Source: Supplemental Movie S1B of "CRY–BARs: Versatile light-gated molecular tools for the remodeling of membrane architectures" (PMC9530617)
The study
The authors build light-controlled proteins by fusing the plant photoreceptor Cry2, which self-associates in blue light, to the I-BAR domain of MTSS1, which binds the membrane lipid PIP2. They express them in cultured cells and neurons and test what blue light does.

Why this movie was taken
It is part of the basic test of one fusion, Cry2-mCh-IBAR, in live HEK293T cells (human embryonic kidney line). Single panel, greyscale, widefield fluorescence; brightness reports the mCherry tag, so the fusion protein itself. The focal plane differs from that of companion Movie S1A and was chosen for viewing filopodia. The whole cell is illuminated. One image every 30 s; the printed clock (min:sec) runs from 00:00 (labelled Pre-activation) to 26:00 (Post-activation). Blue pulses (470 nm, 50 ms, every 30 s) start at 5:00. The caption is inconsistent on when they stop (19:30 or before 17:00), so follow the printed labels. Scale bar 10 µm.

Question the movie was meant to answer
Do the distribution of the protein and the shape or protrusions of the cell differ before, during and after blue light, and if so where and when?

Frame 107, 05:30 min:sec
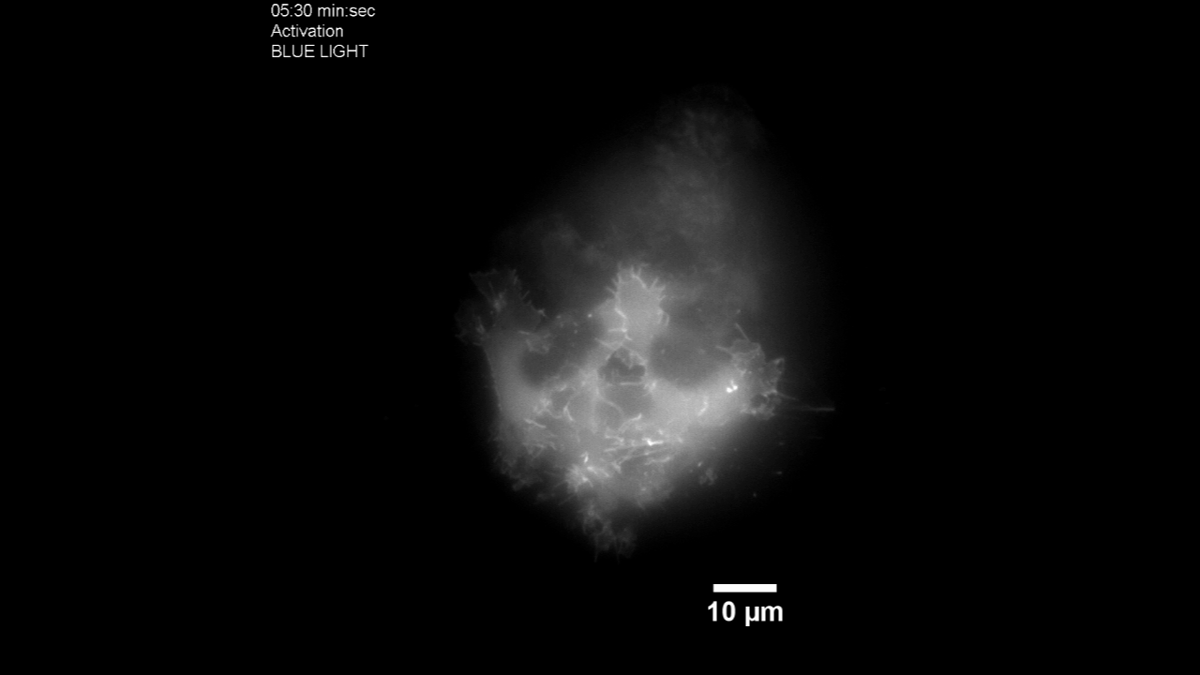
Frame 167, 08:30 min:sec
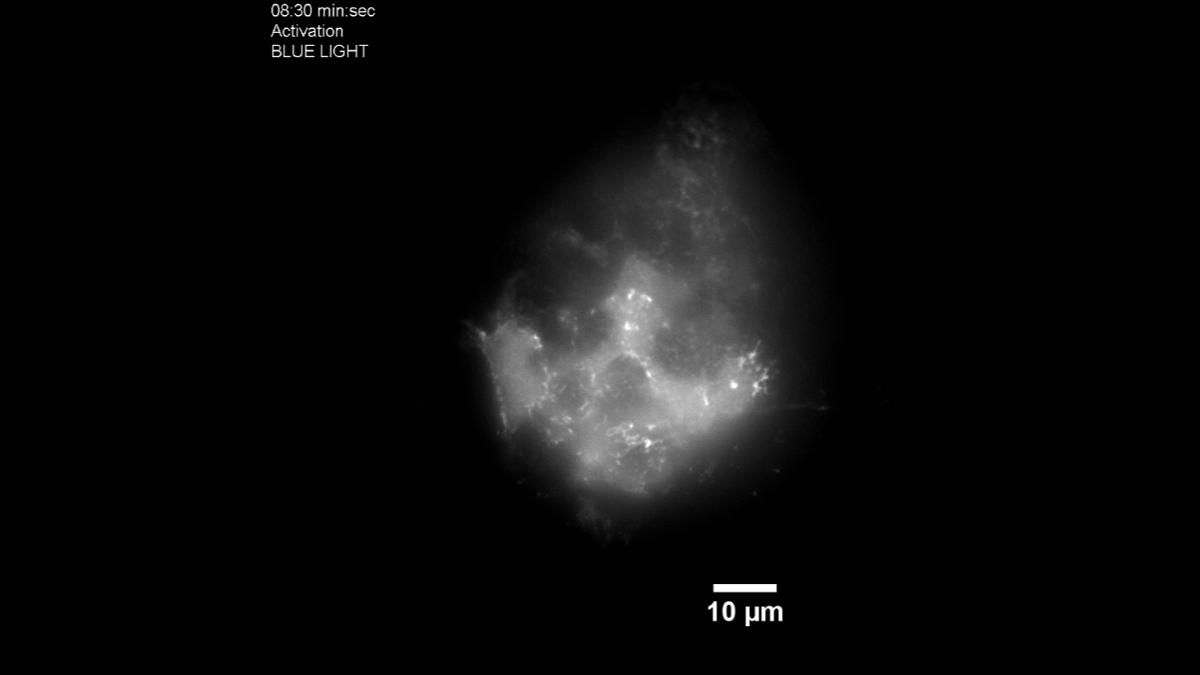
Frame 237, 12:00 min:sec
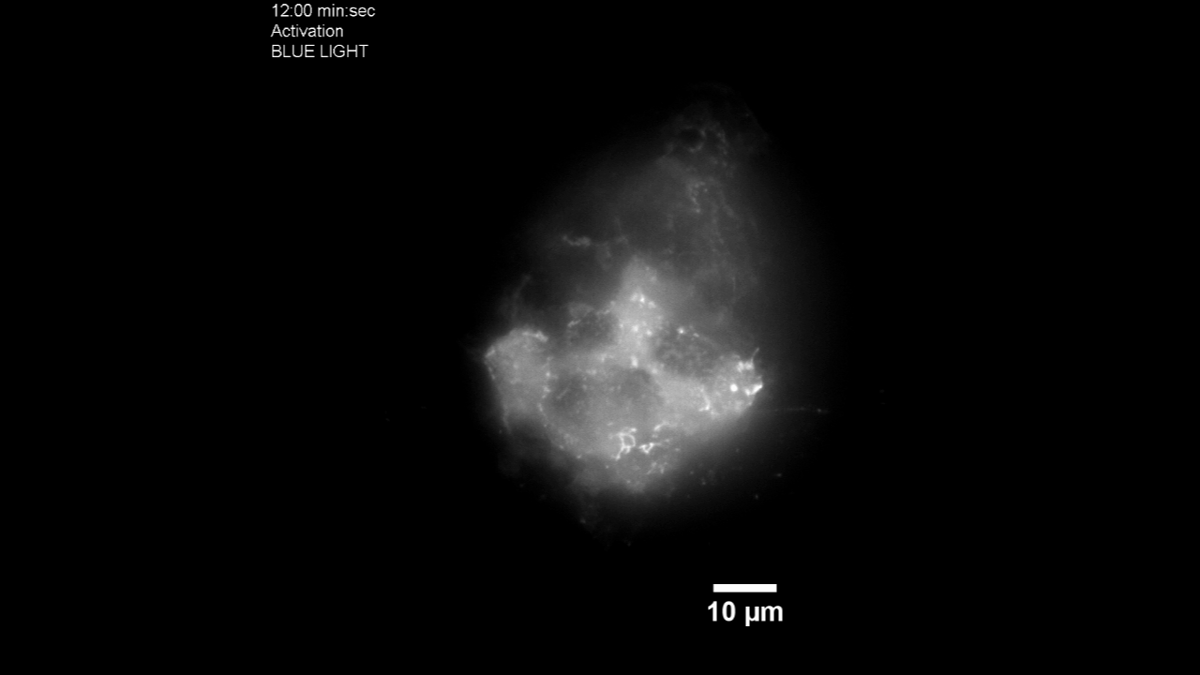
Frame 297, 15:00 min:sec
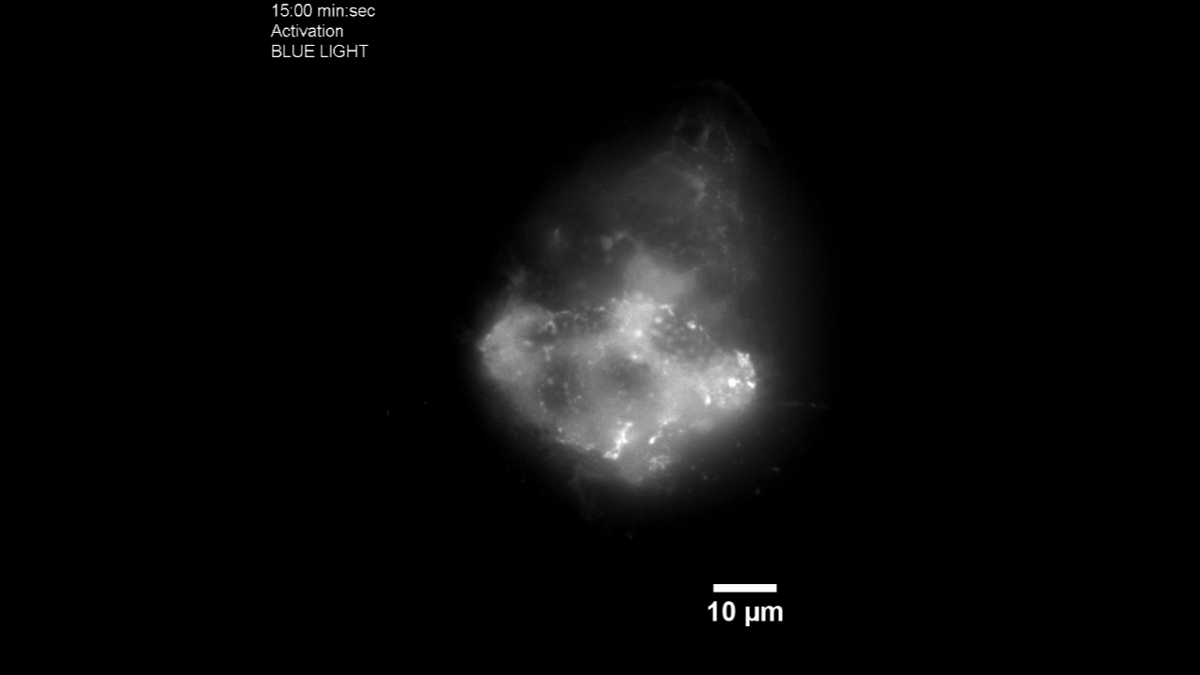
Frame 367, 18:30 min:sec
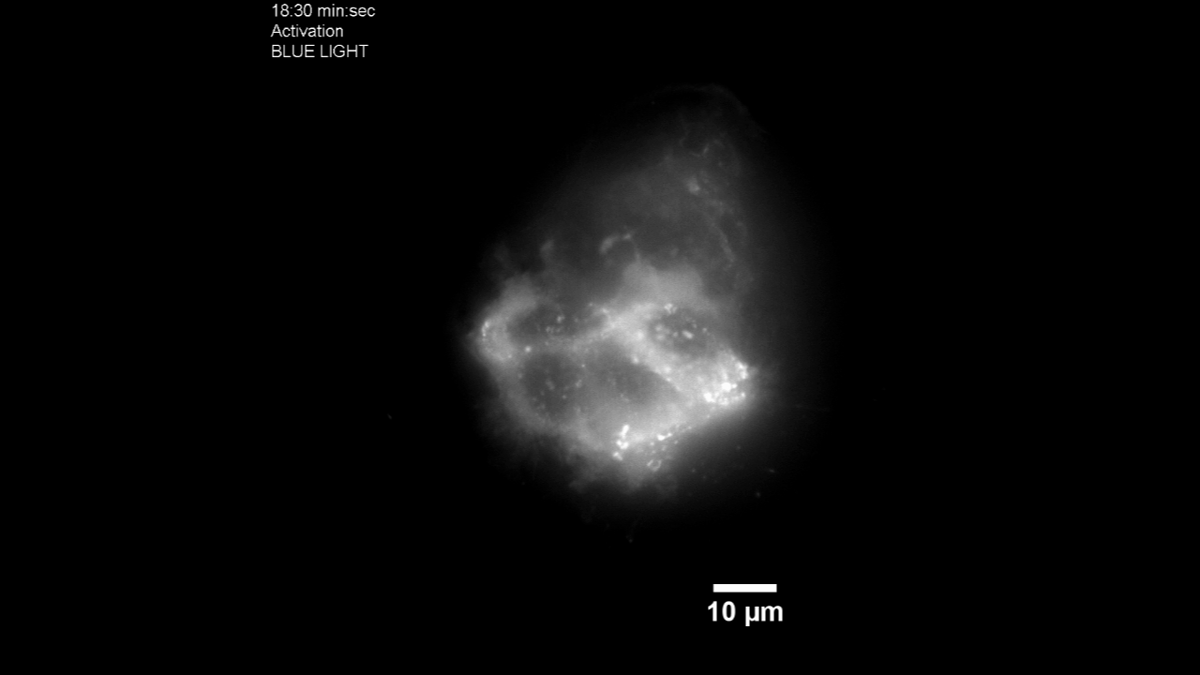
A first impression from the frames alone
Threads build a closed polygon with branch points before collapsing into a clump. Frames: from 11:00 to 12:30 threads form a closed loop a few µm or less across with branches attached, then a dense clump by 13:00. Inference: closed polygons with three-way junctions are unusual for filopodia, which are free-ended. Possible causes are I-BAR clusters zipping neighbouring processes together, a tubular network inside the cell or at a cell contact, or ridges on the surface. This could be a light-induced membrane network that the filopodia reading misses. Overlapping filaments projected in widefield could also mimic junctions.

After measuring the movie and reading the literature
Light makes membrane threads close into small rings
In three of six recordings of human kidney cells carrying a light-clustered membrane-bending protein, bright threads or folds formed one lasting closed ring about 2 micrometres wide during blue light; how the ring is built is not tested.

The test that would decide what this ring is, a z-stack with membrane and fluid dyes, is absent from the paper, and no long dark recording exists. What follows is a confirmed shape with an inferred cause.

Before light the cell group carries tangles of mostly free-ended threads. Six minutes into blue light one remaining tangle reorganises: an arc bridges to the bright node, separates, and by 11:30 a closed ring about 2.0 um wide stands with arms at its corners. It narrows to 1.6 um by 12:30 and is a clump at 13:30. Focus and saturation do not explain it. It rests on three closed images, and its blind score is only modestly above chance crossings.

Two other widefield recordings of the same fusion carry the case further. In S2 the local score is at most 0.06 from 4:00 to 6:00, then at least 0.18 in all 21 images from 7:30 to 17:30, peaking at 0.53, for a branched ring 1.8-2.5 um wide. In S1A a ring at one cell corner scores from 7:30 to 19:30 and is gone at 21:00, having been absent before light. That is one lasting ring in each of three recordings, of six opened for this fusion. Rapid collapse, as in the main movie, is therefore not a rule.

The counter-evidence is substantial. Total ring counts do not clearly rise with light in S1A; S4's Cry2-mCh-IBAR panel scores rings in the dark as well; S3 and S5 show no rise. The claim is about rings that persist, not ring number.

I favour protrusions sticking and merging until the web closes, at about even odds. The authors report coalescence, and I-BAR protrusions are stable and I-BAR tubes semi-flexible. But assembly from threads is visible in only one of three events. The rim of a surface cup or fold is a serious rival, helped by the smooth ring in S1A and by round dark holes in ezrin-GFP after light in Supplemental Fig. S2. Chance overlap fits the main movie alone but not ten minutes in S2. Fusion versus touching, and height in the cell, are unknown.

The paper prints one such ring in Fig. 4A without comment; Figs 2, 5, 6, 7 and 9 show clusters and coalescence but no clear ring. What remains new is a descriptive stage of a described process.

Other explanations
1. Rim of a surface cup, circular ruffle or macropinosome-like fold (about 35%). For: smooth dark-centred ring in S1A and S2, shrinkage in 1.5 min in main; Supplemental Fig. S2 shows round dark holes and a round bright-rimmed body in ezrin-GFP after 20 min light. Against: side arms, visible threads before closure (main), ~10 min life in S2. Untested: no fluid or membrane marker.
2. Filaments crossing in projection (about 10%). For: widefield, weak score in main, chance rings elsewhere (0.23 at one S1A site at 6:00; 5 in the dark in S4 left). Against: same ring in 21 successive images in S2 and about 12 min in S1A.
3. Intracellular tubules or cell-contact structure (about 5%). For: over the cell body in main, height unknown. Against: cell edge in S2 and corner in S1A.
4. Focus, drift, saturation or display artefact (<1%): a check excludes it for the ring; the clump is partly saturated.
Spontaneous rings without light remain possible: there is no full-length dark recording of this fusion.

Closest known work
PMC9530617 (source, opened): nearest. Same construct and cells; reports coalescence and prints one ring in Fig. 4A. Left as new: that closed rings with side branches are a lasting stage, with timing and size.
PMC6385187 (opened, keyword passages): I-BAR domains alone give stable, non-dynamic protrusions credited to stable oligomers; no light clustering, no loops in passages returned.
PMC4956757 (opened, keyword passages): I-BAR-coated tubes in vesicles are semi-flexible (persistence length ~4 um), tube-vesicle junctions immobile at high density; no tube-to-tube rings in passages returned.
PMC2682576 (opened, keyword passages): I-BAR filopodia and actin; branched processes after latrunculin, no loops in passages returned.
PMC8355319 (abstract only): macropinosomes form mostly by colliding ruffles, the nearest known for the cup rival.
PMC4750063 (abstract only): simulated BAR tubulation through a transient network; different scale.

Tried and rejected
Measurements against or uninformative:
- Ridge-mask holes missed the visible ring at 11:30-12:30, so its flat counts mean nothing.
- Basin depth caught it only at 12:00 (0.14) and counted more dark gaps before light than after.
- Whole-cell ring score in main: weak separation from pre-light crossings.
- S1A whole field: 3-5 chance rings per image before light (0.06-0.09), 1-9 in light; one-image scores reach 0.23. Total ring number is not a light effect; persistence is the claim.
- S4: IBAR-Cry2-mCh 0, then up to 12, then 0; WH2 0 throughout; but Cry2-mCh-IBAR 5 in the dark and 5-10 in light, with focus change and dense crossings, so it does not support light-specificity.
- S5: 10-17 ring calls per image at all times, noise-dominated. S3: 3-4 throughout. Neither supports a rise, nor shows a positive case, so they are not clean negatives.
- Checks returned nothing; 11 and 45 replaced them.

